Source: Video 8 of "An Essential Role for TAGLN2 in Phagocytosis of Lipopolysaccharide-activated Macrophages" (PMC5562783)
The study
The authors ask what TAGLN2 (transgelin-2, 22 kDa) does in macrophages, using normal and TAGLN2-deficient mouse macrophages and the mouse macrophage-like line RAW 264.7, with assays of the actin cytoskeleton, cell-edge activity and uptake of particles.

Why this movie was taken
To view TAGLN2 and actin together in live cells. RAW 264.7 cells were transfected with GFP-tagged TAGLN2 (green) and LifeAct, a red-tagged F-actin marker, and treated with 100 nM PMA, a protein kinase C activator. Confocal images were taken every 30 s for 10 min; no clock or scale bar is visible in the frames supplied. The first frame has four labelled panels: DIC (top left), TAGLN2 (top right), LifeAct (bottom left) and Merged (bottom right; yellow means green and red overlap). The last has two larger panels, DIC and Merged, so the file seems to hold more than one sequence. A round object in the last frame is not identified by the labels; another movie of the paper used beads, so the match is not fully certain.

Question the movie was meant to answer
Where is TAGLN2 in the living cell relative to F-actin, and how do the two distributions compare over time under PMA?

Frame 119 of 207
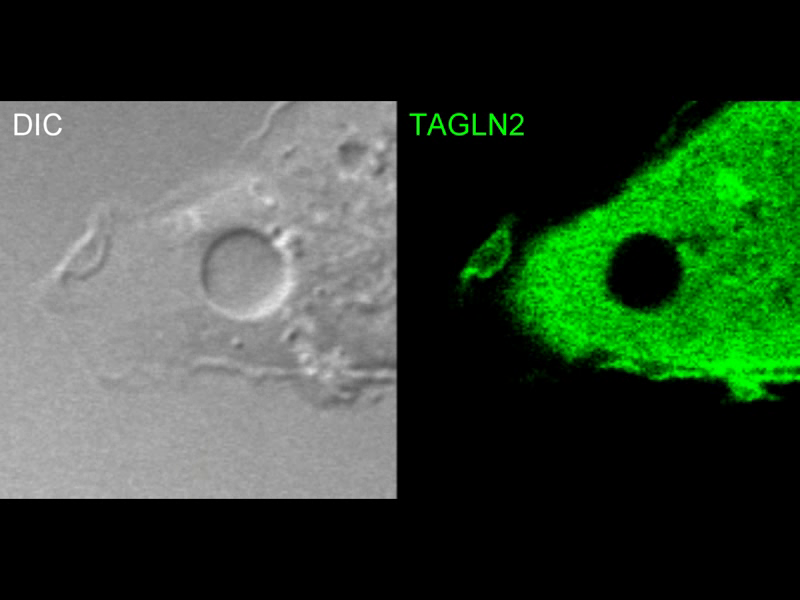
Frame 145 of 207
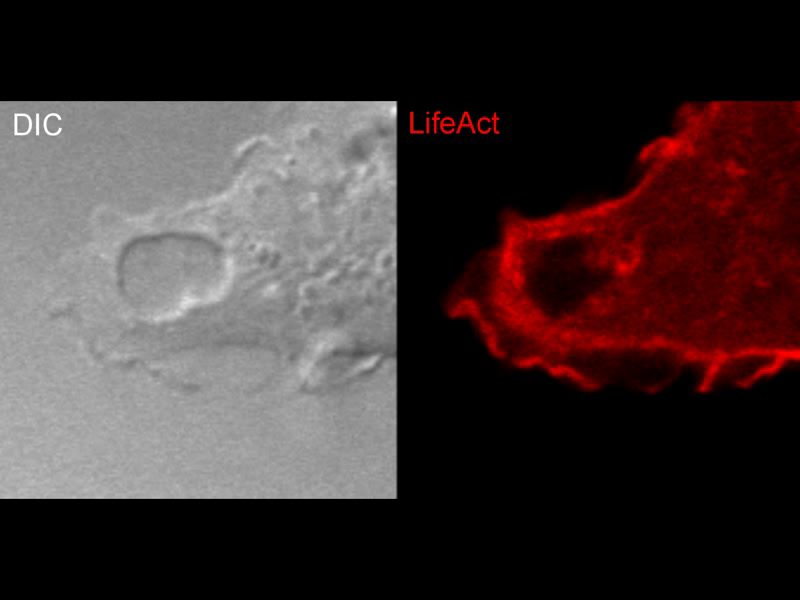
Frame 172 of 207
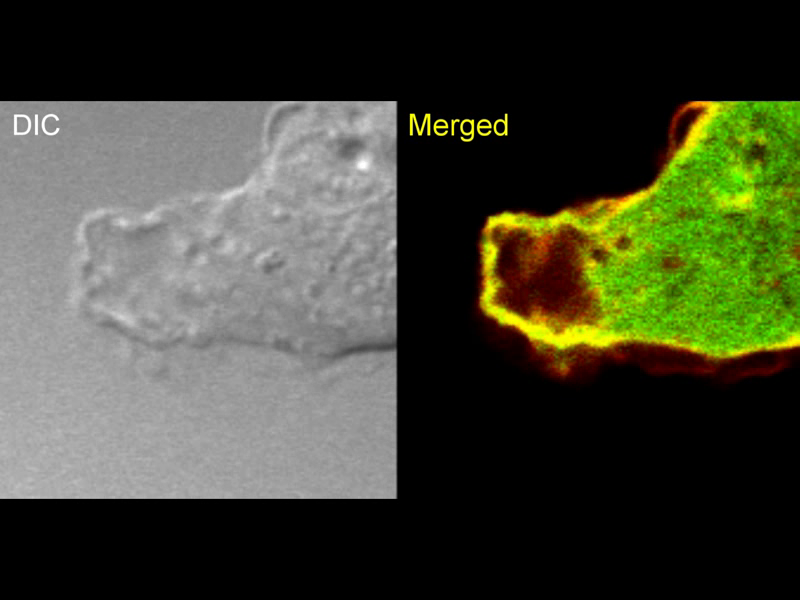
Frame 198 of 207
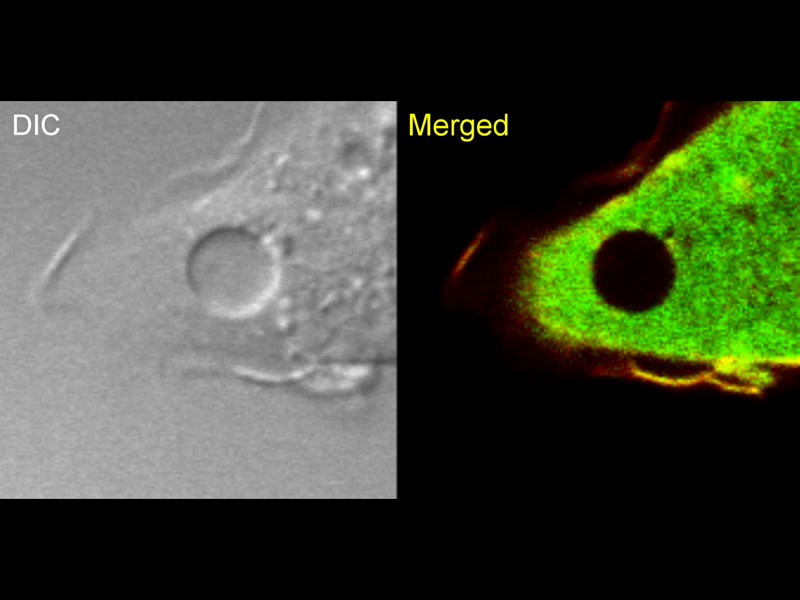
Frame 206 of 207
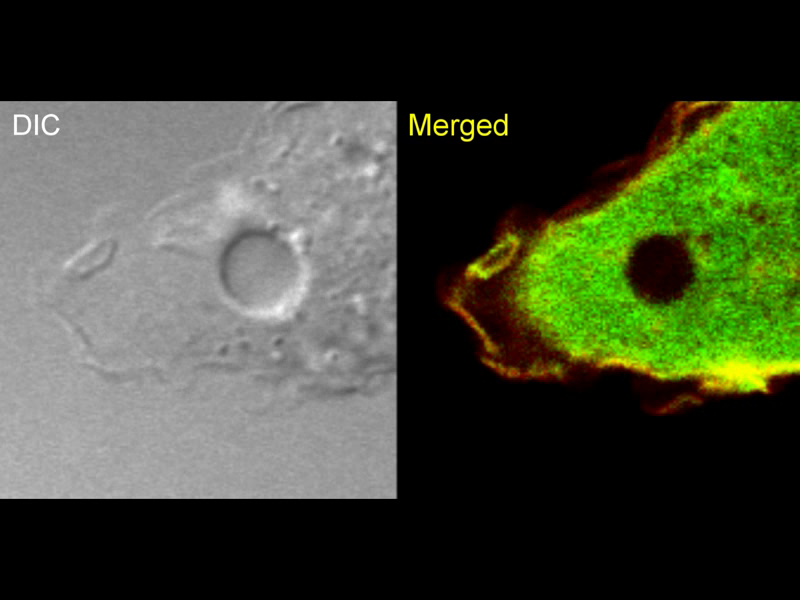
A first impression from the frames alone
TAGLN2 joins F-actin late at new edges and cup walls. New folds and rims first appear LifeAct-dominant, then gain TAGLN2. The outer fold is almost purely LifeAct at 176 and has doubly labelled crests by 182-188. The crest and rim at 198-206 follow the same course. The notes find that TAGLN2 rises even at equal LifeAct brightness, and that wall LifeAct peaks minutes before wall TAGLN2. TAGLN2 is reported in vitro to block Arp2/3 branching and protect filaments from cofilin. I infer that it may mark a maturation step, from fresh branched actin to older or debranched filaments. Fold height, focus and channel scaling could contribute.

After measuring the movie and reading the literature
TAGLN2 rises after actin in new folds
In one moving macrophage, three of the four new surface folds and rims measured gained TAGLN2 relative to an actin marker over 0.5 to 2.5 minutes, but cut-off faint green exaggerates the change and nothing in the movie can tell real late binding from folds growing taller or coming into focus.

First, the limits. This is one cell in one movie, with one focal plane, clipped display values and no free fluorescent protein. Volume, height, focus, fluorophore and branching could not be tested, so the cause of what follows is open.

A PMA-treated RAW 264.7 cell throws up folds while closing a large vacuole. The first reader saw new folds begin red (LifeAct) and turn yellow (plus TAGLN2), and proposed that TAGLN2 joins ageing actin.

Part of the look is made by the file. Frame 165, the stated start, is a crossfade. Weak green is cut to black: over 90% of pixels with LifeAct 20-40 show almost none before frame 193. Green then steps up over the whole cell between 191 and 193 without red, turning a red lower fold yellow at once.

Yet brightness does not explain it all. At equal LifeAct, displayed TAGLN2 rises in 3 of 4 new structures: outer fold 27 to 55, crest 49 to 87, rim 33 to 67. The lower fold falls, 23 to 9, before the step. A curve taken from each feature's first frame predicts an outer-fold mean of only 19 at frame 187 where 34 is seen. The size of the rise depends on the unknown offset, from about 1.3 to 2-fold. In-plane width does not account for the outer fold, where the widest class rises 21 to 53.

Evidence also runs the other way. Local contrast and distance terms remove over half of the crest effect, though they enlarge that of the outer fold. Two old edges are nearly flat before the step; afterwards the tail stays flat but the lower protrusion gains up to twofold in its dimmest bin, so the crest and rim lack a clean control. Video 5, the only other two-label movie, has a TAGLN2-poor pseudopod tip that falls and then rises, and its cup gains both labels together. The cup-wall lag is weak: the green wall widens and then nears saturation.

I favour clipped green plus folds gaining height or entering focus (60%), with true late joining at 30%. Debranching is a guess: nothing here reports it.

The source text says complete colocalization and similar kinetics; Fig 3 agrees broadly, and Figs 4 and S3 have no TAGLN2 channel. TAGLN2 blocks Arp2/3 branching in vitro. The nearest known behaviour is coronin, absent from the advancing edge of Dictyostelium cups. What is left as new is a changing TAGLN2/LifeAct ratio in three structures of one cell.

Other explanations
1. True late joining of TAGLN2 to actin, about 30%. For: matched-LifeAct rise in 3 of 4 structures, 1.3-2x whatever offset from 0 to 60 is used; survives in-plane width in the outer fold; younger rim below older crest. Against: 1 of 4 falls; Video 5 tip has no steady rise; crest and rim lie in the epoch where 1 of 2 old edges also rises; no volume control.
2. Maturation from branched to debranched filaments (within rival 1, about 5%). For: TAGLN2 blocks Arp2/3 branching in vitro (PMC5883021). Against: no test in this movie.
3. Display clipping and the green step alone, about 10%. For: checks. Against: rise at matched LifeAct within each epoch.
4. Thicker red section or focal offset between colours (contributor to the best explanation). For: lumen haze red 64 v green 5. Against: could be actin-rich membrane above or below; no z series.
5. Lateral channel shift. Against: 0-0.7 px in outer fold and rim with almost no gain in correlation; crest 2.5 px at 198 and 1-1.1 px at 200-202 (.90->.92, .92->.94, .95->.95), so its first step may be affected.
6. Bleaching. Against: pre-step old edges at matched LifeAct nearly flat; green bleaches, body 161->115 over frames 5-31, which would hide a rise.

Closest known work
PMC5562783 (source, opened in passages): same movie; claims complete colocalization and similar kinetics. New beyond it: a TAGLN2/LifeAct ratio that changes with age in 3 of 4 new structures of one cell, cause unknown.
PMC5883021 (opened in passages): TG2-GFP overlaps F-actin at PMA lamellipodia in COS-7; TAGLN2 blocks Arp2/3 branching in vitro. No timing in passages read.
PMC2851664 (opened in passages; nearest for the kind of behaviour): in Dictyostelium cups and waves coronin lies behind or inside the actin layer, and the advancing cup edge lacks it. Same idea of a binding protein following new actin; other protein and organism, shown as layering.
PMC8060441 (review, opened in passages): cofilin protection, phagocytic cup; no timing read.
PMC10285543 (review, opened in passages): no delay read.

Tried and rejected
Withdrawn from my first report: that clipping explains most of the rise (its pooled curve was partly circular; first-frame curve fails); that the crest gains all its green in one step (bright bin keeps rising); that in-plane widening explains the outer fold; a firm offset of 24 (fits give 27-269). Rejected: frame 165 as start; pooling across the green step; global drift before the step; lateral shift for outer fold and rim. Old tail and lower protrusion carry far more green at equal LifeAct than new folds (tail 66-76 in the 60-90 bin, frames 9-26, v 10-19 for the outer fold at 70-100), so no single curve fits the whole cell; panels differ in scale. Post-step 'front' box and saturated wall not used. PMC5559269 searched for Scp1/transgelin: no match.

